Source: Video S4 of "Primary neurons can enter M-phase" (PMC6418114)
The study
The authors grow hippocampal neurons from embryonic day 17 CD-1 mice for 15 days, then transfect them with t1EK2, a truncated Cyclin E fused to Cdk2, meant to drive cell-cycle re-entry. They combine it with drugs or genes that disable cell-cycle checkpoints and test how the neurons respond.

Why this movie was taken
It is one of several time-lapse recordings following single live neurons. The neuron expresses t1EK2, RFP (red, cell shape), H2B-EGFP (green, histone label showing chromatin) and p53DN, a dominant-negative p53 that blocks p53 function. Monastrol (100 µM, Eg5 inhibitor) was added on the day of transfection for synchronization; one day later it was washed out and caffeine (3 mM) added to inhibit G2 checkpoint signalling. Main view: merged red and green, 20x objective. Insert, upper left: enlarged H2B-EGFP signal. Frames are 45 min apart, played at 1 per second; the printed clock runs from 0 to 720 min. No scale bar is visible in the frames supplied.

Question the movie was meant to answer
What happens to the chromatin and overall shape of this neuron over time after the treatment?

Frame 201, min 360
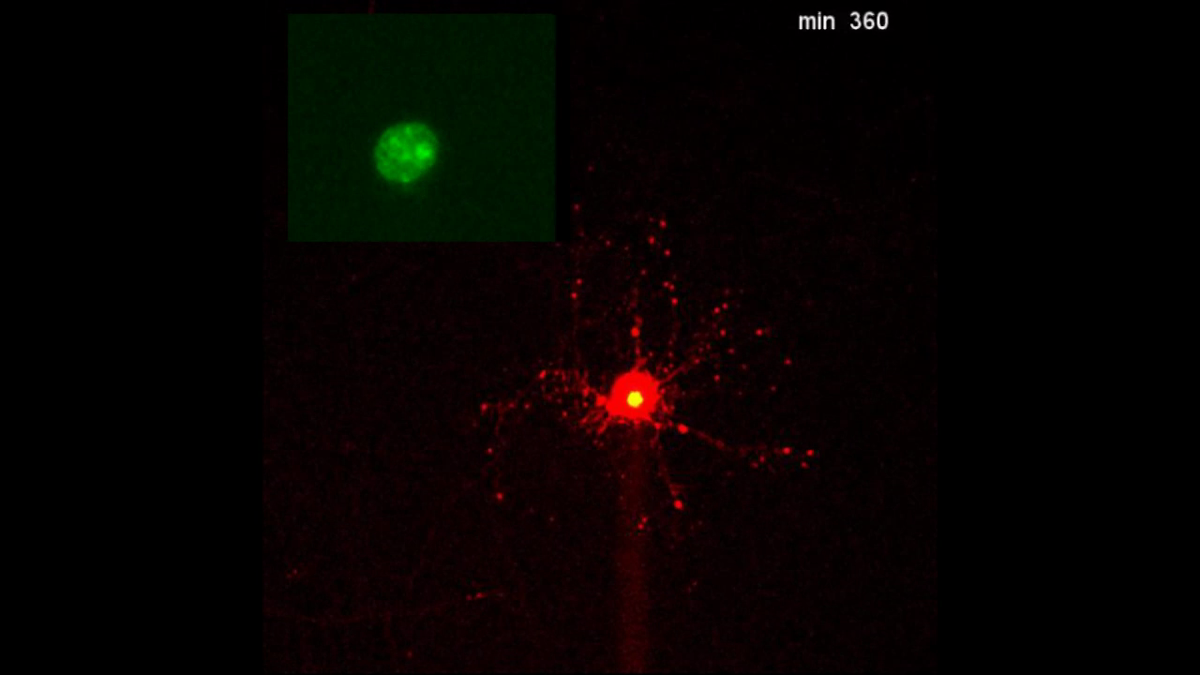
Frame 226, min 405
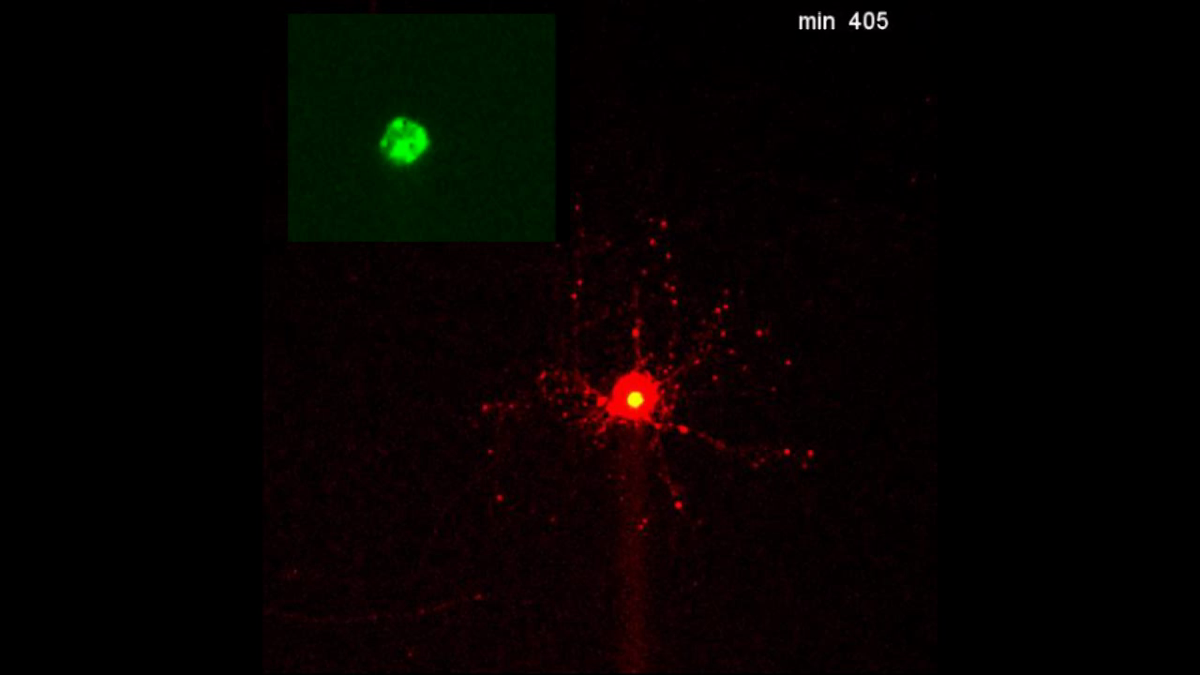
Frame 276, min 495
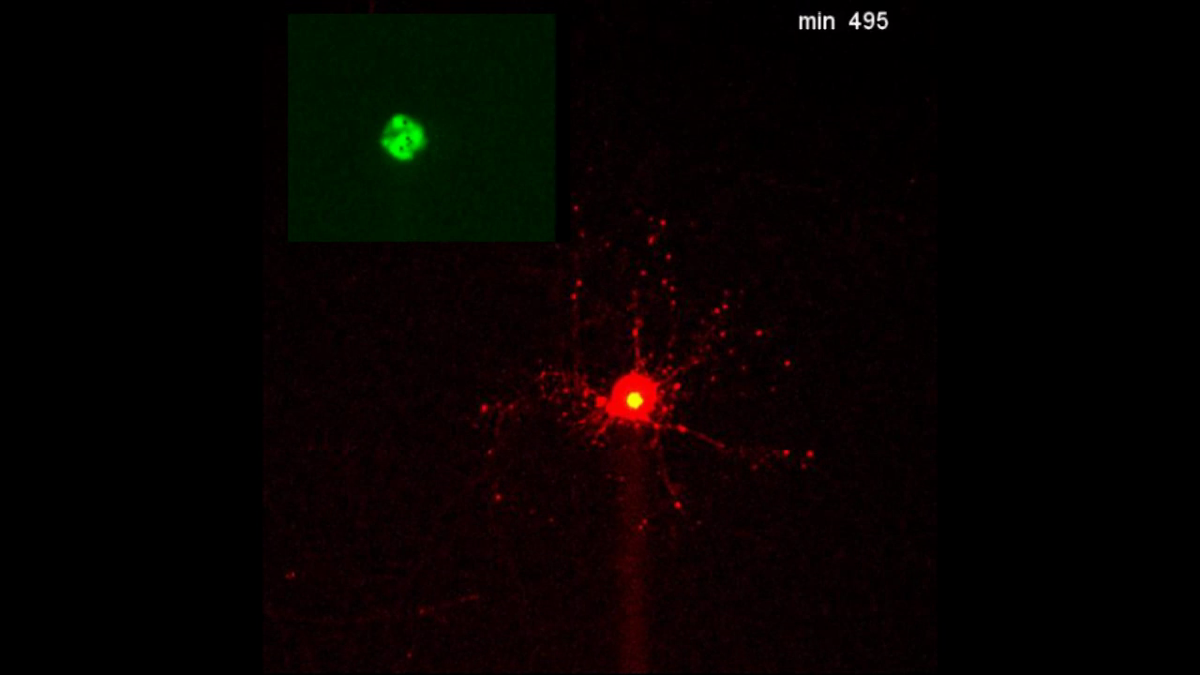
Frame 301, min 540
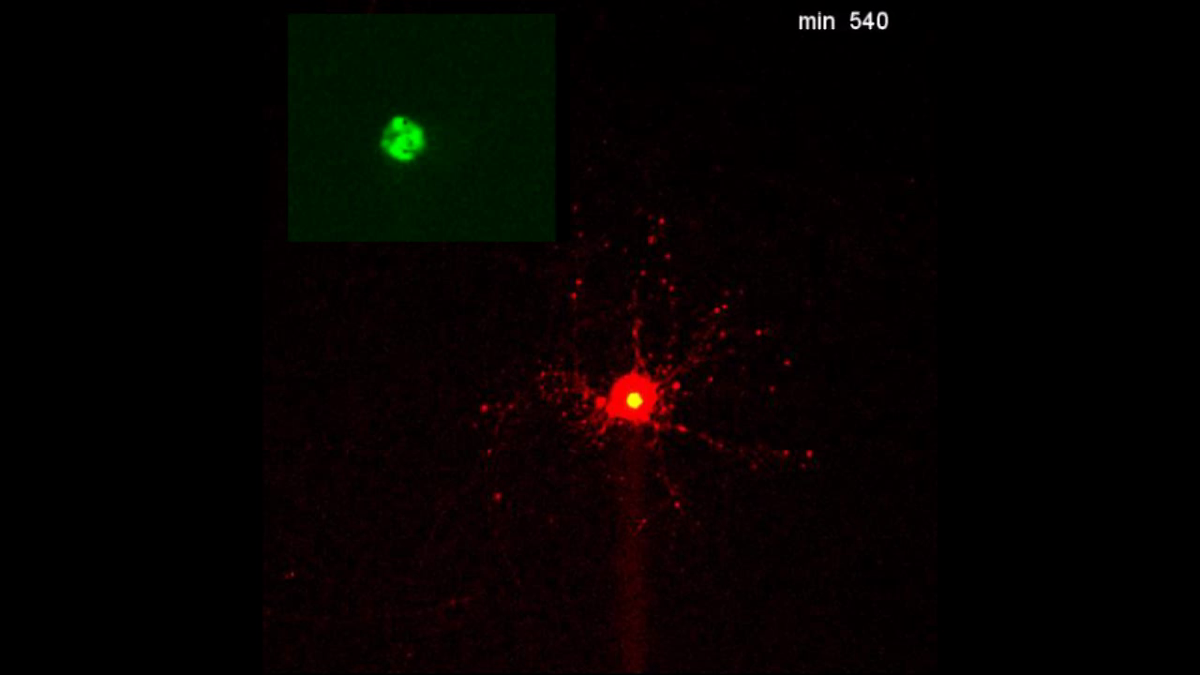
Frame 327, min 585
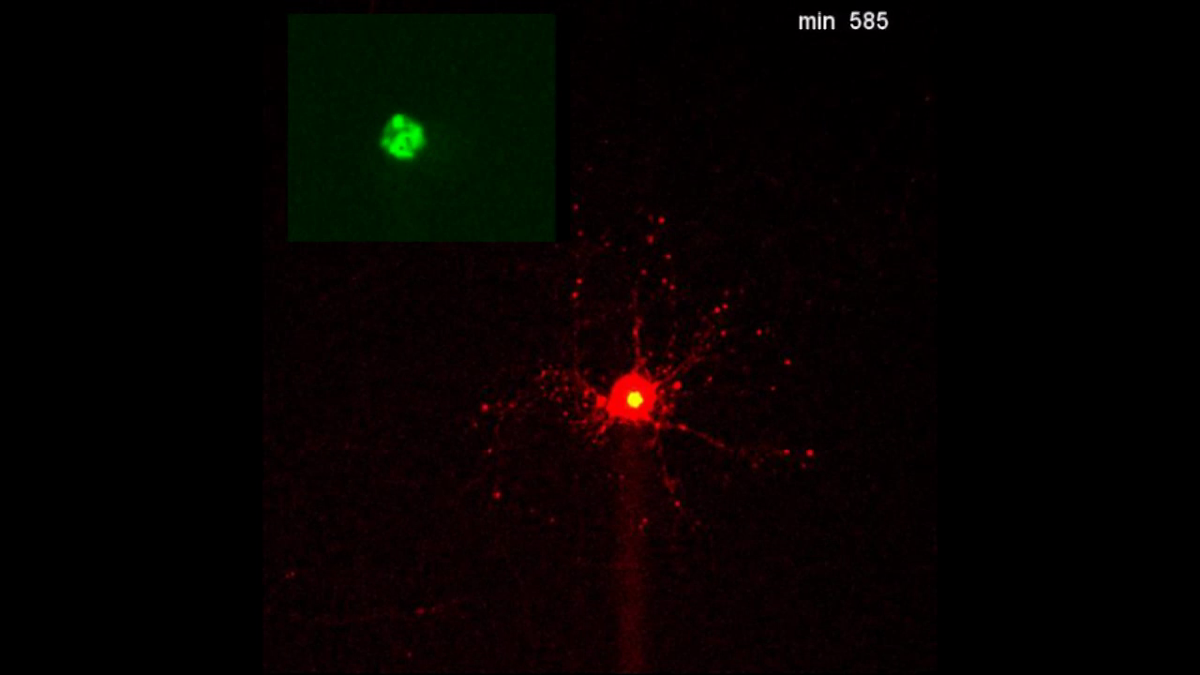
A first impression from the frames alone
Large proximal beads shrink back into thin continuous shafts around and after nuclear collapse, while distal beads stay fixed. Seen: a large round swelling on the proximal dendrite is prominent from 135 to 360 min, smaller by 405, a pair of small beads at 495, and a thin, slightly wavy, nearly continuous shaft from 540 to 720. The big bead at the base of the long lower dendrite and one in the short-dendrite cluster also shrink or disappear over roughly the same period. Distal beads hardly move and remain round. Known: beading in other neurons can reverse if membrane stays continuous and swelling or calcium load subsides. Inference: the proximal arbor may be partly un-beading, or its beads may be draining into the soma, in a cell whose nucleus already looks pyknotic. Beading may therefore not be a one-way step to fragmentation, and proximal and distal segments may differ in continuity with the soma. The earlier notes treated reappearing shafts mainly as a focus effect. Focus does not readily explain one sharp bead vanishing while distal beads stay sharp, although the two could lie at different heights.

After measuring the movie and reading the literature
Dendrite beads of a dying neuron fade away
In one dying cultured neuron, 17 of 29 measured swellings along its branches lost dye over several hours while 12 held or gained it, but the two branches measured between beads did not refill, so this looks more like beads emptying than branches recovering.

What cannot be tested comes first: there is one cell, the soma is saturated, and there is no stack, permeability dye or photobleaching. Neither cause nor destination of the lost RFP is shown.

The neuron beads abruptly between 90 and 135 min and its nucleus shrinks between 360 and 405 min. The first reader saw large proximal beads shrink and thin shafts appear, and suggested partial reversal or drainage.

Shrinkage of the large beads is real. The movie has 17 true time points and is stable after 135 min. Three large beads retain 0.41, 0.44 and 0.30 of their RFP and all three narrow. Blurring the early images until they lose as much makes them wider, so defocus fails for these. The same control shows that defocus could mimic fading of the small beads, where it is not excluded. Bleaching or scaling would dim all beads.

The rest of the description needs narrowing. In the union of beads chosen early and late, 17 of 29 lose signal and 12 keep or gain it. My first set, chosen by early brightness, gave 17 of 26 and a clear distance effect (p=0.005); beads chosen late give 3 of 15, and the trend in the union is weak (p=0.09; 0.04-0.20 with other apertures). Opposite fates occur 9-23 px apart. So 'proximal shrinks, distal fixed' is at most a tendency. Shafts do not come back: in both dendrites measured, the ridge falls early and then stays flat or drifts lower while the bead fades, and the top segment's total drops from about 59k to 34-37k. The 'continuous shaft' is a dim process that was visible all along. One bead left of the soma persists and another beside it grows more than twofold. Large-bead decline starts before nuclear shrinkage.

The best guess is bead-by-bead emptying in a degenerating arbor, about 50%. Axonal spheroids are known to shrink, break down or fade and to become permeable in culture. Against this, large beads empty slowly and shrinkage was rare in cultured axons. Drainage to the soma (25%) stays open; true recovery is unlikely. Reversible beading is already established, with recovery in minutes in ischaemic cortex.

Repetition is poor: in S5 only 2-3 of 13 beads decline, and in S7 one bead on a dividing cell shrinks amid a gain change. The paper cites S4 only as death in interphase; the figures and supplement pages viewed, including protocol Fig. S2b, do not analyse beads. What remains new is one more instance, in dendrites of one cell.

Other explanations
1. Drainage through continuous shafts into the soma: about 25%. For: large beads decline in step on several dendrites, a weak shaft signal remains. Against: no shaft rise at 45-min sampling in 2 of 2 shafts, a neighbouring bead grows. Soma proxy flat but the soma is saturated, so untested.
2. True un-beading/recovery: about 8%. For: 3 of 3 large beads narrow. Against: no shaft regains intensity, the nucleus stays shrunken, a new bead grows.
3. Focus or height change: about 10% as the main cause, and not excluded for any of the 13 small losers: synthetic blur of sigma 3-4 px alone gives ratios 0.34-0.52. Against: large beads narrow; sharp stable beads sit 9-23 px from fading ones.
4. Bleaching, scaling or repeated frames: <3%, since 12 of 29 beads keep or gain signal in the same frames.
5. Bead-specific breakdown or quenching of RFP: about 5%, untested.

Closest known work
Nearest: PMC11581001 (opened): axonal spheroids end by shrinking, breakdown or uniform fading; 64% shrink/break down and 33% fade uniformly in zebrafish; in culture 95% fade uniformly. Same: single swellings lose cytoplasmic label with different fates. Differs: injured axons. Left as new here: only that it is seen in dendrites of one t1EK2/p53DN hippocampal neuron dying in interphase, with some beads growing meanwhile.
PMC7508847 (opened): spheroids on injured cultured axons rupture and become dextran-permeable, depending on time rather than size. Differs: axons, permeability measured.
PMC3137632 (opened): dendritic beading in ischaemic cortex recovers in <3 min and recurs, or becomes terminal. Differs: fast recovery of dendrites.
PMC12502544 (opened): NMDA beading lasting 40-70 min; cites adult distal-first beading and Ikegaya 2001 (not opened). No bead-by-bead emptying in the passages read.
PMC3674721 (opened): caffeine (0.5-2 mg/mL) causes beaded neurites in SH-SY5Y cells; bears on formation, not loss.
PMC9558009 and PMC2668765 (opened): loosely related. PMC3287119 (opened): no beading passage.

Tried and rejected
Drift, gain, repeated frames: do not explain mixed fates. Selection bias: real; late-selected beads show 3 of 15 losing, so the loss count was given for the union. Strict proximal/distal split: rejected; the distance trend is p=0.005 in early-selected beads but p=0.09 in the union and p=0.14 in late-selected beads. Defocus: rejected for 3 large beads, not for small ones. Shaft refilling: none. Bead size as predictor: Spearman -0.25, p=0.22. Nuclear collapse as trigger: the large-bead decline starts earlier. Soma gain as proof of drainage: not testable because the soma is clipped.

